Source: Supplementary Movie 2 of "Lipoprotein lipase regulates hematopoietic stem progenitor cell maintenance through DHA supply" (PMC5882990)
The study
Lipoprotein lipase releases free fatty acids from triglycerides carried in the blood, and needs the cofactor Apoc2 to work. The authors use zebrafish lacking apoc2 or lpl, which have high blood triglycerides, and examine their blood cells and blood formation at several ages.

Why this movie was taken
It shows the circulation in a living apoc2 mutant larva at 6.3 days post-fertilization. Supplementary Movie 1 is the wild-type counterpart at the same age. The larva is anaesthetised, mounted on its side in 1% low-melting agarose and filmed on a Keyence BZ9000 microscope. It is a single bright-field panel with no fluorescent marker or stain; the grey levels are transmitted light. For blood counts, the authors took three frames from such videos, counted cells by hand in the caudal vein and averaged them. The file has 30 frames of 800 by 600 pixels; the frame interval is not stated, and no clock or scale bar is visible in the frames supplied.

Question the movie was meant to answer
How many blood cells circulate in the caudal vein of an apoc2 mutant larva at this age, compared with wild type?

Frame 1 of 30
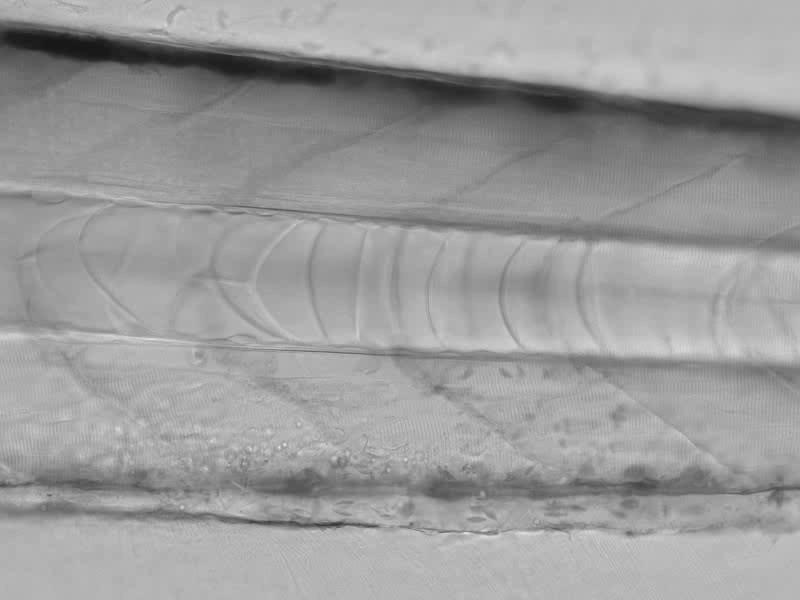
This is the tail of an apoc2 mutant larva, where blood circulates beside a blood-forming tissue. Vacuolated notochord cells form the stiff axis, their curved boundaries crossing it, and striated muscle segments flank it, their chevrons pointing toward the head. Normally the heart pumps nucleated, elliptical erythrocytes tailward through the caudal artery beneath the notochord, and they return headward through the more ventral caudal vein. In zebrafish of this age, the caudal haematopoietic tissue between these vessels supports stem and progenitor cells and releases blood cells into the circulation.

Lipoprotein lipase, with Apoc2 as cofactor, frees fatty acids from circulating triglycerides. The experiment asks whether losing that activity alters the number of cells in the vein, as a readout of blood production and survival.

The vein already carries cells: scattered spindle-shaped and oval profiles, probably erythrocytes seen at different angles, lie in the ventral channel with clear gaps between them. Similar profiles just under the notochord probably mark the artery. Small round cells or granules above the vein probably belong to the haematopoietic tissue, though bright-field cannot identify their lineage. The column looks sparse rather than packed, but calling it anaemic needs the wild-type counts, and one frame cannot establish flow.

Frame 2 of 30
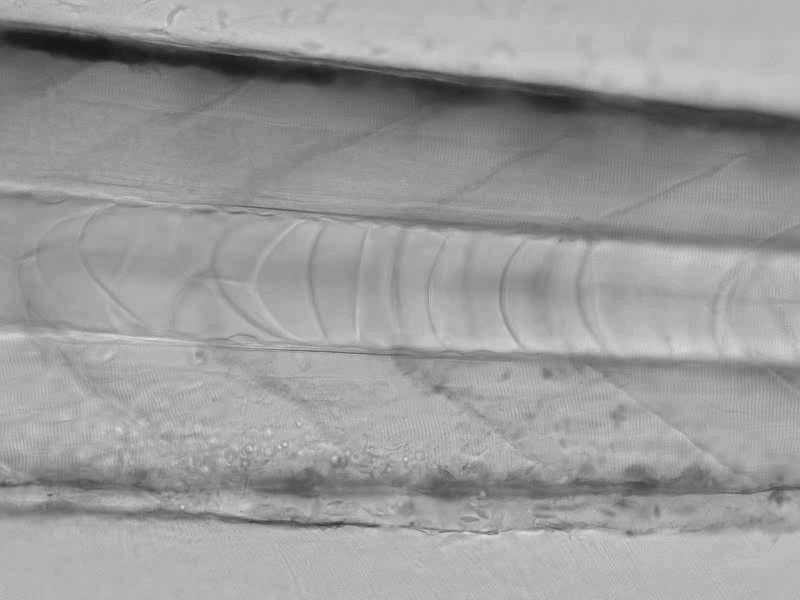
Blood is moving both ways through this mutant tail. Beneath the notochord three profiles, probably erythrocytes in the caudal artery, shift together about two cell lengths tailward, so that one now lies over a fixed, blurred profile. In the caudal vein the spindle-shaped and oval cells shift together headward by nearly half a cell length. Notochord, muscle striations and myosepta stay in register, so the larva itself did not move. A step shared by whole groups makes swapping of look-alike cells unlikely, although two frames cannot show whether the speed is steady. This is the normal circuit, out by the artery and back by the vein, so the heart is probably still driving flow despite the loss of Apoc2.

The round cells or granules above the vein mostly hold their places, as expected for material lodged in haematopoietic tissue rather than carried in plasma. At the vein's dorsal edge one or two cells slide headward and ventrally, as though joining from a side branch. The vein stays sparsely filled, though reduced blood production still requires the wild-type comparison.

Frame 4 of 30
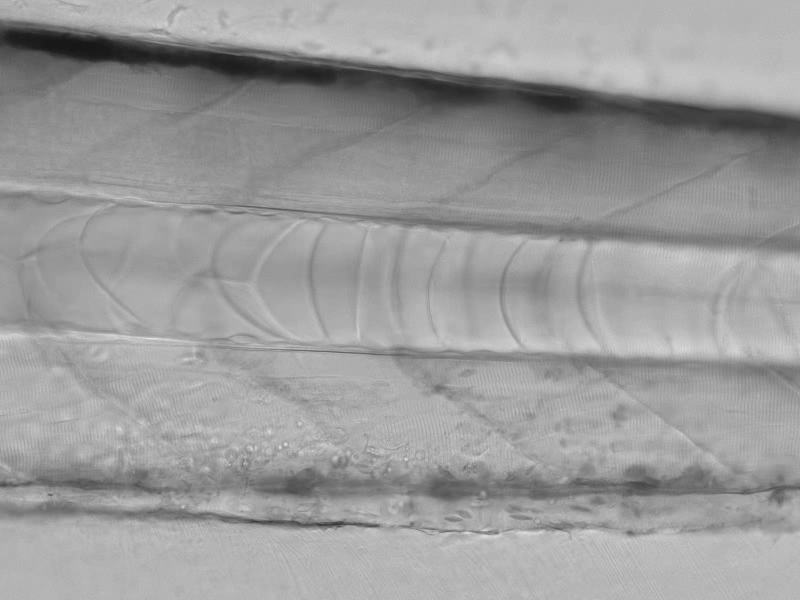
The artery is now showing a heartbeat's push while the vein drains steadily the other way. Beneath the notochord the free profiles, probably erythrocytes, shift together tailward by about three cell lengths and then by about four, a lengthening step that fits the acceleration after a beat. One blurred profile there stays in place and is probably not circulating. In the vein several spindle-shaped and oval cells keep their order while each moves headward by about half a cell length per frame, as expected for passive carriage in low-pressure venous return.

Toward the tail a faint cell over the notochord rises past its dorsal edge into the dorsal muscle, so some arterial blood is probably climbing an intersegmental vessel as well as continuing to the tail tip. At the vein's dorsal edge the cells noted before slip into the headward stream.

Gaps still separate the venous cells. The same cells recur in neighbouring frames, so these are not independent samples of blood-cell number.

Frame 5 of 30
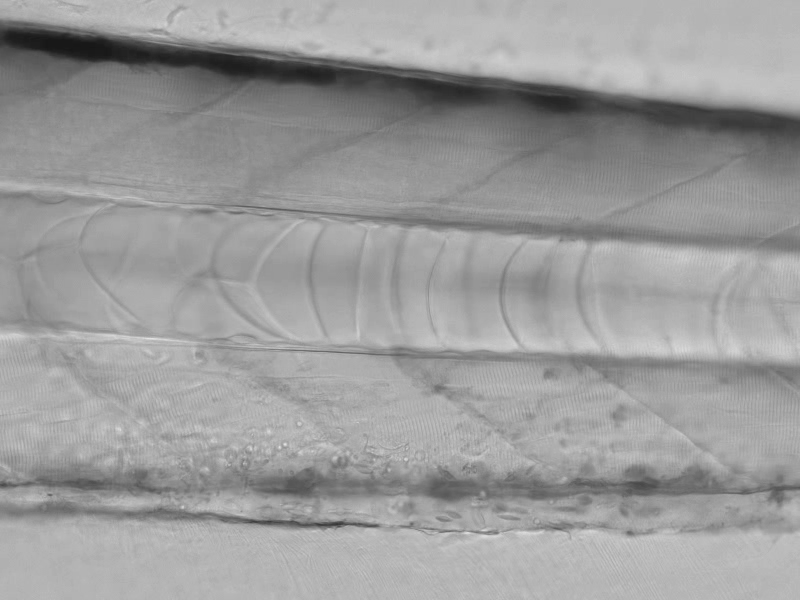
The vein keeps draining headward, carrying its erythrocytes at slightly different speeds. The leading spindle-shaped pair advances about half a cell length, while the long cell tailward of it, a dark cell near the dorsal border and a tilted cell further tailward each advance about two-thirds, so distance from the border in this view does not by itself set the speed. Most long cells lie along the vessel, but the tilted cell and a large pale cell standing across the channel show that some are turning in the shear or lie at other depths.

The moving cells slide past two small round bodies that do not move. Those bodies may be attached to the vessel wall or lie outside the lumen, so they should not be counted as circulating without further evidence.

Beneath the notochord the ovals move tailward by about three cell lengths, less than in the previous step, as flow slackens after the beat. One has moved on to overlap its stationary neighbour. The loss of Apoc2 has not stopped venous return, and few new cells have replaced the old ones.

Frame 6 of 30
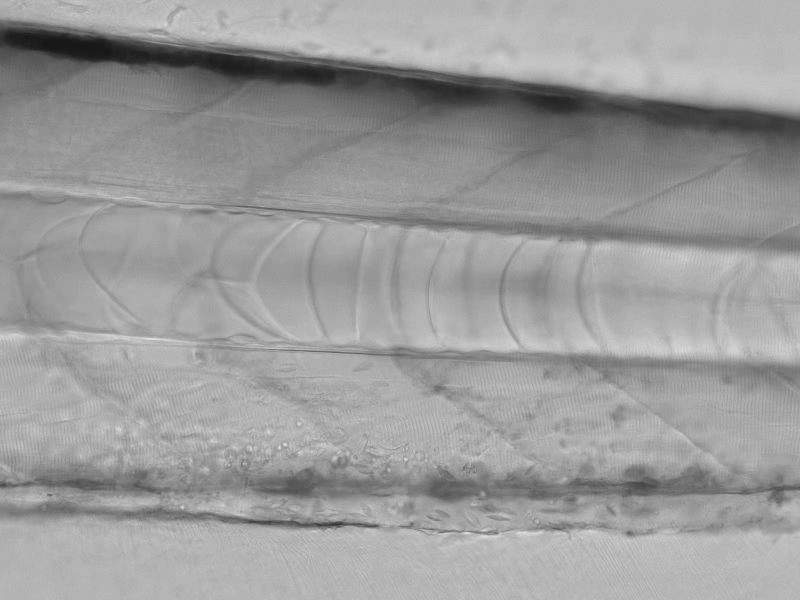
The artery is slowing between beats but still carries cells tailward several times faster than the vein returns them. Two ovals beneath the notochord, probably erythrocytes, move together tailward by two to three cell lengths, and fainter profiles further along take about two, so a whole group confirms the direction. One dark cell near the tail end of the view scarcely moves while its neighbours pass. It sits beneath the place where a cell climbed dorsally a few frames ago, and may be delayed at the mouth of that intersegmental vessel. The fixed blurred profile holds its place again.

In the vein the spindle-shaped pair, the two cells behind it and the tilted cell each advance by half to two-thirds of a cell length. A broad, blurred profile behind the tilted cell keeps pace, so it is probably a circulating cell out of focus. Known circuit anatomy would explain the contrast in speed, with the vein wider and downstream of the tail's resistance vessels. The vein remains sparse, with largely the same cells.

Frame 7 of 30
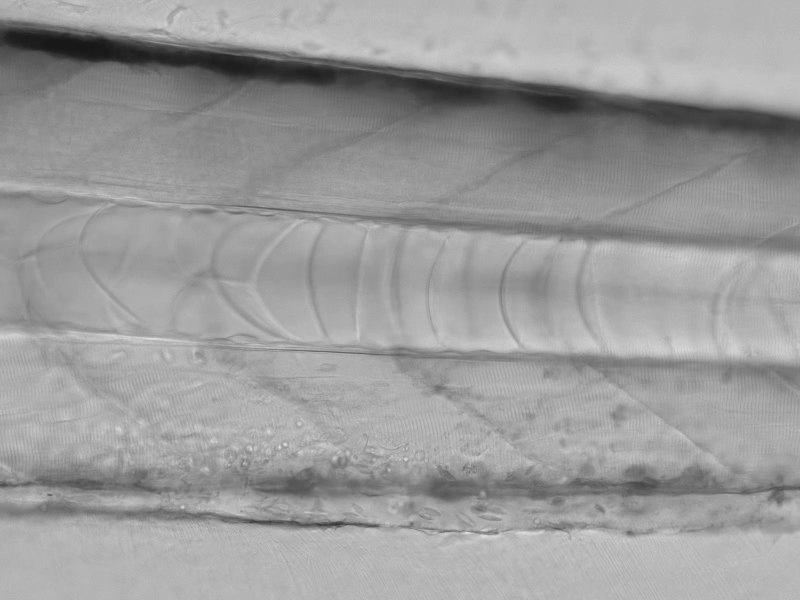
Arterial flow falls to its slowest so far while the caudal vein drains at nearly the same pace. Both ovals beneath the notochord, probably erythrocytes, move on together by about two cell lengths, so the trailing one now lies between the positions the two held before. Fainter cells further along take the same step. The dark cell that lingered near the tail end turns upright and starts to rise, which strengthens the idea that it is entering an intersegmental vessel.

In the vein the leading spindle-shaped pair, the two cells behind and the tilted cell further tailward each advance by about half a cell length. The tilted cell keeps its angle over this step, though it stood nearly upright when first seen, so it is turning slowly in gentle shear. A small round body nearby stays put as the cells pass, so it is probably attached to the wall or outside the lumen.

The haematopoietic tissue shows no cell clearly leaving for the vein. The same few venous cells support sparse filling here but not its cause.

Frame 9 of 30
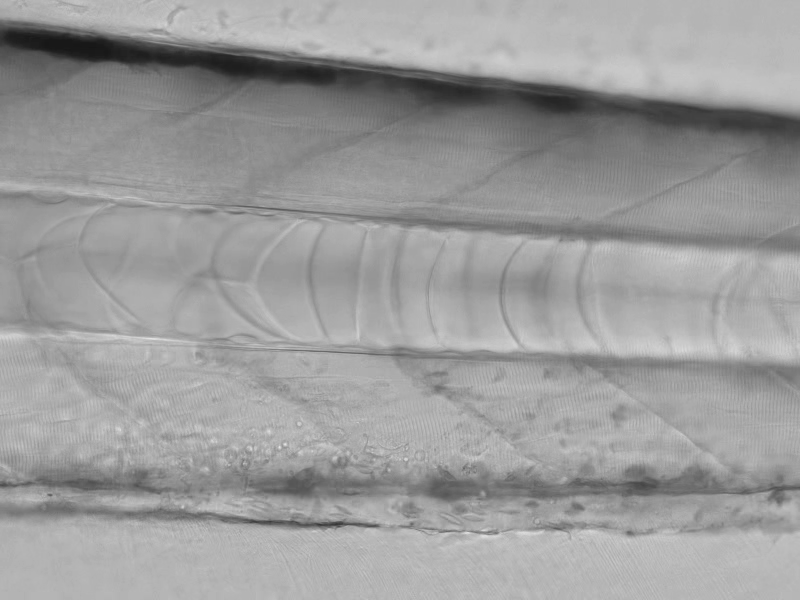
The next heartbeat reaches the artery. Two ovals beneath the notochord, probably erythrocytes, first move tailward by about two cell lengths and then by about three, keeping close to the same spacing. This acceleration of two cells together is what a heartbeat-driven pulse would produce. New profiles follow from the head side.

The vein scarcely answers within these frames. Its spindle-shaped pair advances headward by slightly less than half a cell length per frame, the tilted cell and the dark cell ahead of it by slightly more, all passing stationary round bodies. Capillary resistance and vessel compliance probably damp the pulse before blood reaches the vein.

The cell that turned upright beneath the notochord now climbs across it toward the back, about two cell lengths per frame at its fastest, so the vessel it entered is an arterial intersegmental one. A few blurred cells come into view in the vein from the tail side, but gaps remain. At this pace the visible venous segment would be only partly replaced during the movie, so counts from nearby frames largely resample the same cells.

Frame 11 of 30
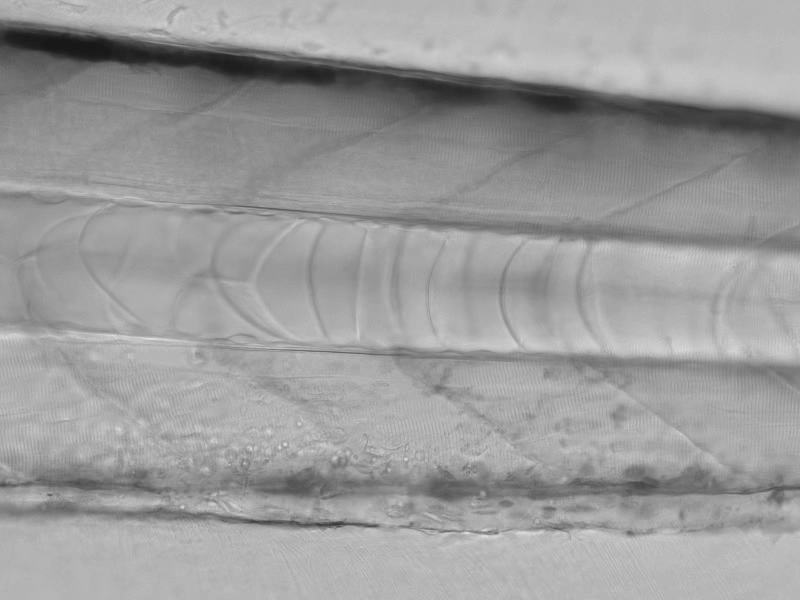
Blood reaches the dorsal trunk through an intersegmental vessel while the artery passes another peak of flow. The climbing cell, probably an erythrocyte, rises over the notochord to an oval near its dorsal edge and then an upright profile just beyond, keeping the steady pace it has held since leaving the artery. That continuous path makes an arterial intersegmental vessel the best reading.

In the artery two ovals leap about four cell lengths tailward and then about three. The peak comes six frames after the last one, as regular beats would give, so arterial cells outpace venous ones roughly sevenfold at the peak. A loose run of fainter cells follows from the head side.

The vein's spindle-shaped pair still moves headward past the stationary bodies. An upright profile becomes sharp at the vein's dorsal border. A blurred precursor had been moving headward along that border in the previous frames, so this is probably a cell already in the stream that came into focus, not one leaving the haematopoietic tissue. The vein remains sparse.

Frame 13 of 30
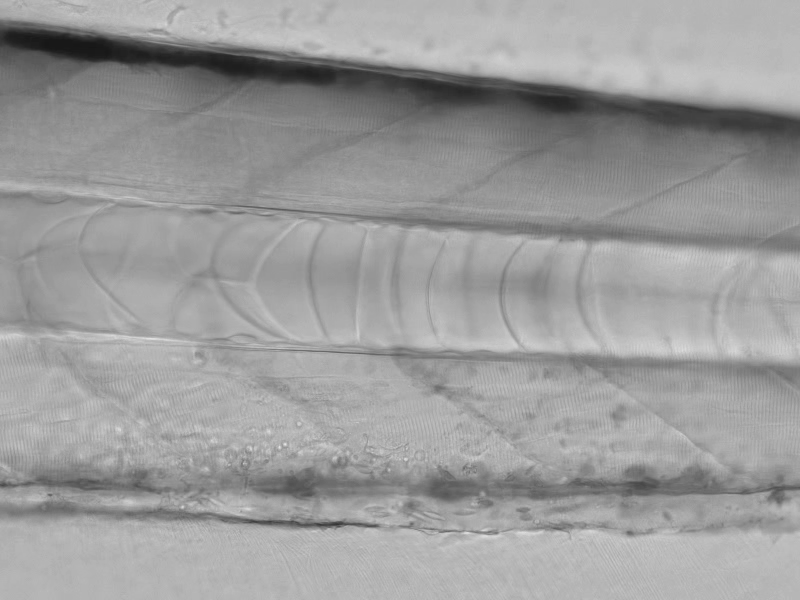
Venous return continues with small differences in cell speed, while the artery slackens after its peak. In the vein two oval cells, probably erythrocytes, each move headward by about half a cell length per frame or slightly more, while an upright profile further tailward moves slightly less and the gap between them widens a little. Laminar drag could explain this if the slower cell lies nearer a wall in depth. That cell also tilts from upright toward the vessel axis, as a flattened cell turning in shear would. It travels within the lumen, so it is probably circulating; I see no cell crossing in from the haematopoietic tissue.

The artery now carries a longer run of cells, at least six faint profiles that move tailward together by about two cell lengths per frame past the stationary one. The cell in the intersegmental vessel appears once more, higher in the dorsal muscle, and then is lost from view, which supports its climb toward the back. Venous gaps persist among largely the same cells.

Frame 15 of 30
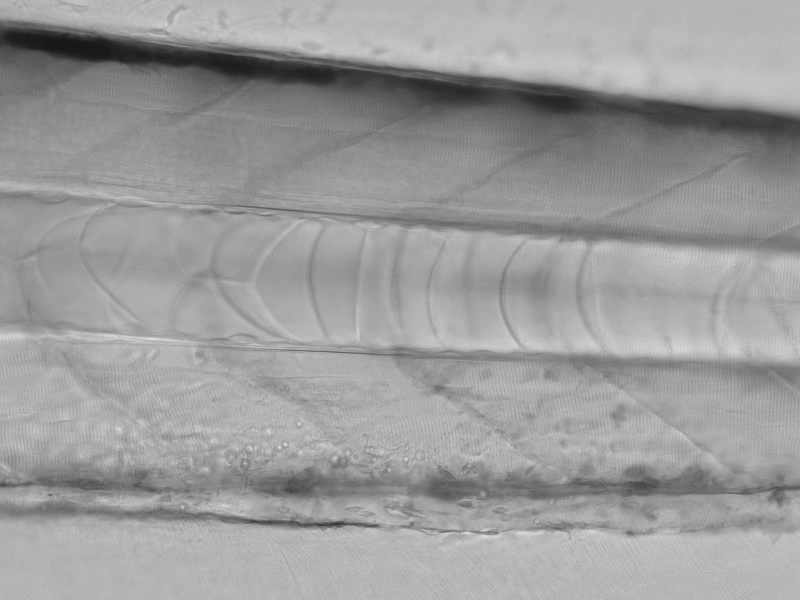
The third heartbeat seen here pushes the arterial train tailward. Its cells, probably erythrocytes, move by about two cell lengths and then nearly four, so a sharp oval leaves its place and a fainter one from behind arrives just short of it. The order does not reverse. New ovals appear toward the head, as expected for blood arriving from the heart, and the darker stationary profile stays put.

The vein answers much less. An oval in mid-channel advances slightly more than half a cell length per frame, and the oval ahead of it, close to the dorsal border, about half, so their gap narrows a little. Wall drag could slow the dorsal cell, but in earlier frames it moved faster than this at much the same height. It is now passing fixed bodies at the dorsal border, which may locally slow the stream, or it may have shifted in depth.

The haematopoietic tissue shows no visible release, and the vein remains sparse.

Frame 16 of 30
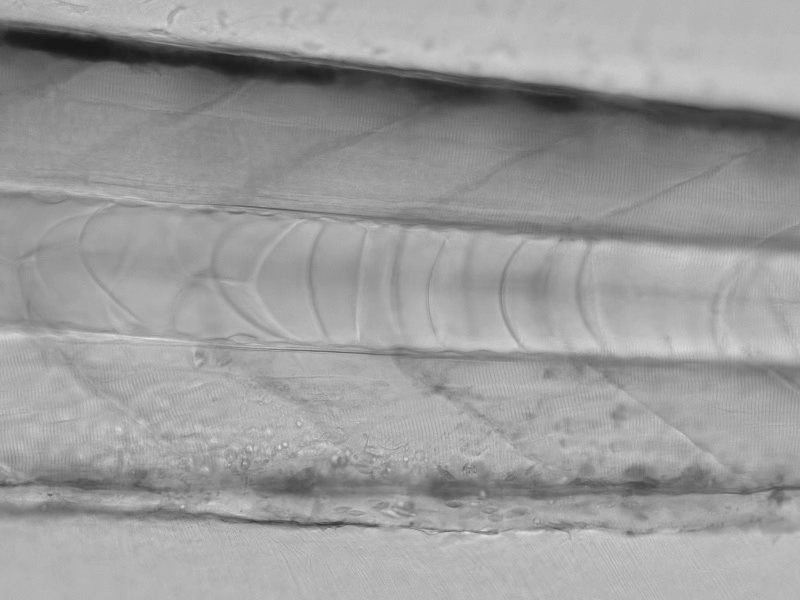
The artery reaches a third peak of flow, again six frames after the last, while the vein drains headward at about half a cell length per frame. Beneath the notochord the bulk of the arterial train moves about four cell lengths tailward and blurs beyond the next myoseptum. The two ovals that had appeared toward the head, probably erythrocytes, probably move on together as well, as the profiles now just beside and tailward of the fixed round profile on the head side.

In the vein a small cluster of spindle-shaped and oval cells is sharp just tailward of the refractile fixed bodies at the dorsal border. Each of its cells has a match one step tailward in the last frame, so the cluster came with the stream and has become clearer by moving into focus. Cells therefore travel in uneven groups, and a count from a single focal plane depends on which depth is sharp.

A faint cell over the notochord is moving toward the artery, opposite to the climbing cell seen earlier, so it may be returning in a venous intersegmental vessel. The haematopoietic tissue shows no clear release.

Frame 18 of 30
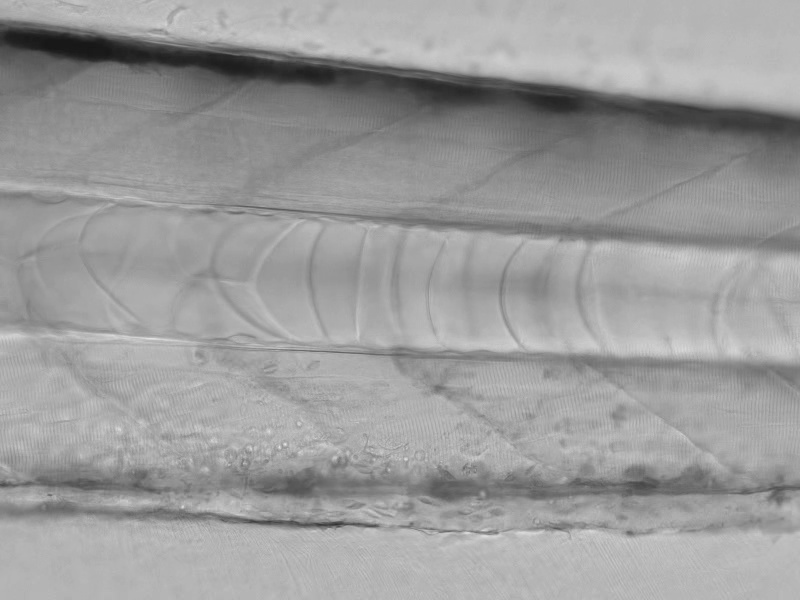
The artery delivers a fresh group of erythrocytes as flow slackens after the beat. The profiles first seen near the fixed round profile on the head side move tailward together by two to three cell lengths and then by about two, ending as two sharp ovals with a fainter one between. Their kept order shows carriage in a train, with arterial cells moving about four to five times as far as venous ones per frame.

The faint cell over the notochord continues ventrally and now crosses the level of the artery. It does not turn tailward with the arterial stream, so it probably lies in a separate vessel returning blood from the dorsal trunk, a venous intersegmental vessel.

The vein carries its small cluster headward by about half a cell length per frame past the fixed bodies at the dorsal border, so the cluster was in transit and not lodged. The cells that follow from the tail side are mostly blurred and widely spaced, so supply remains patchy. The haematopoietic tissue shows no clear release, and a local gap cannot separate low production from uneven spacing.

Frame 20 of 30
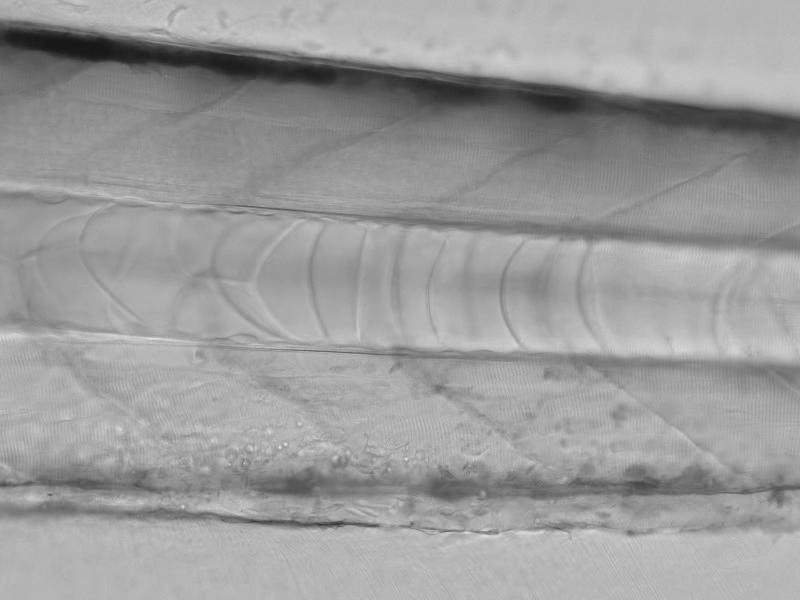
The artery keeps delivering cells toward the tail at its slow, between-beat pace. The leading oval beneath the notochord, probably an erythrocyte, moves about two cell lengths per frame and ends sharp at the edge of the next myoseptum, while the trailing oval follows at roughly the same step with fainter cells between. The group therefore stays together as it travels.

The descending cell has now passed below the artery into the haematopoietic region, moving ventrally by well under one cell length per frame. Its continuous path from over the notochord marks it as blood returning from the dorsal trunk, probably in a venous intersegmental vessel, not as a cell born in that tissue.

The vein keeps draining headward, now at slightly less than half a cell length per frame, among the slowest steps so far. That dip follows the arterial lull, so a weak trace of the heartbeat may reach the vein. Its small cluster moves on past the fixed bodies. Return remains patchy, the haematopoietic tissue shows no clear release, and low production still cannot be told from uneven spacing.

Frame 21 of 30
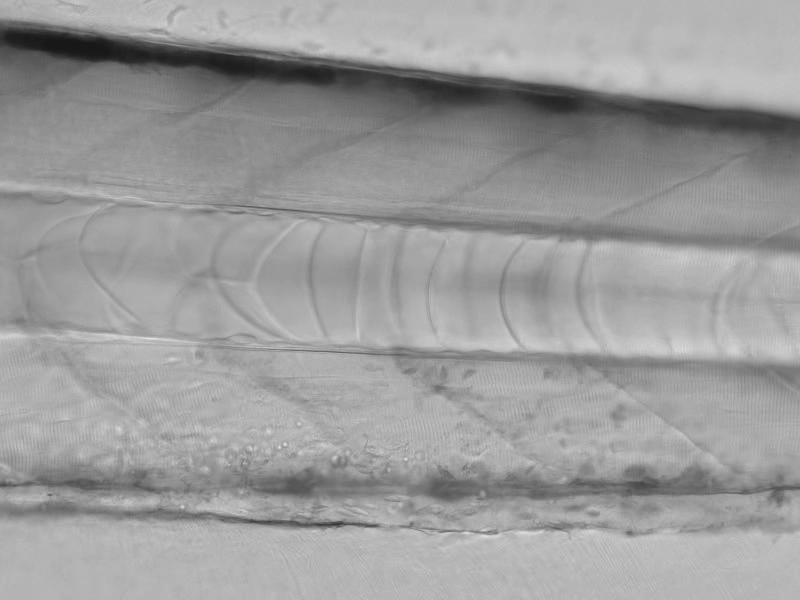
A new heartbeat drives the arterial group tailward. The two ovals and the fainter cells between them, all probably erythrocytes, leap together by nearly four cell lengths. They reappear past the myoseptum as two distinct ovals with an upright profile between, so this is the group already followed, not a new arrival. The ovals lie at different angles, so they may be tumbling or spread in depth. The dark profile further tailward has not moved, so it should still not be counted as circulating.

The vein answers weakly: an oval behind the fixed ventral body advances by slightly more than half a cell length, after steps slightly below half. A pulse nearly doubled in the artery but only slightly raised in the vein fits damping across the capillary bed.

The returning intersegmental cell continues ventrally through the haematopoietic region toward the vein. Gaps remain, and no cell is seen to leave that tissue itself. A brief arterial cluster shows uneven spacing, not a fuller blood supply.

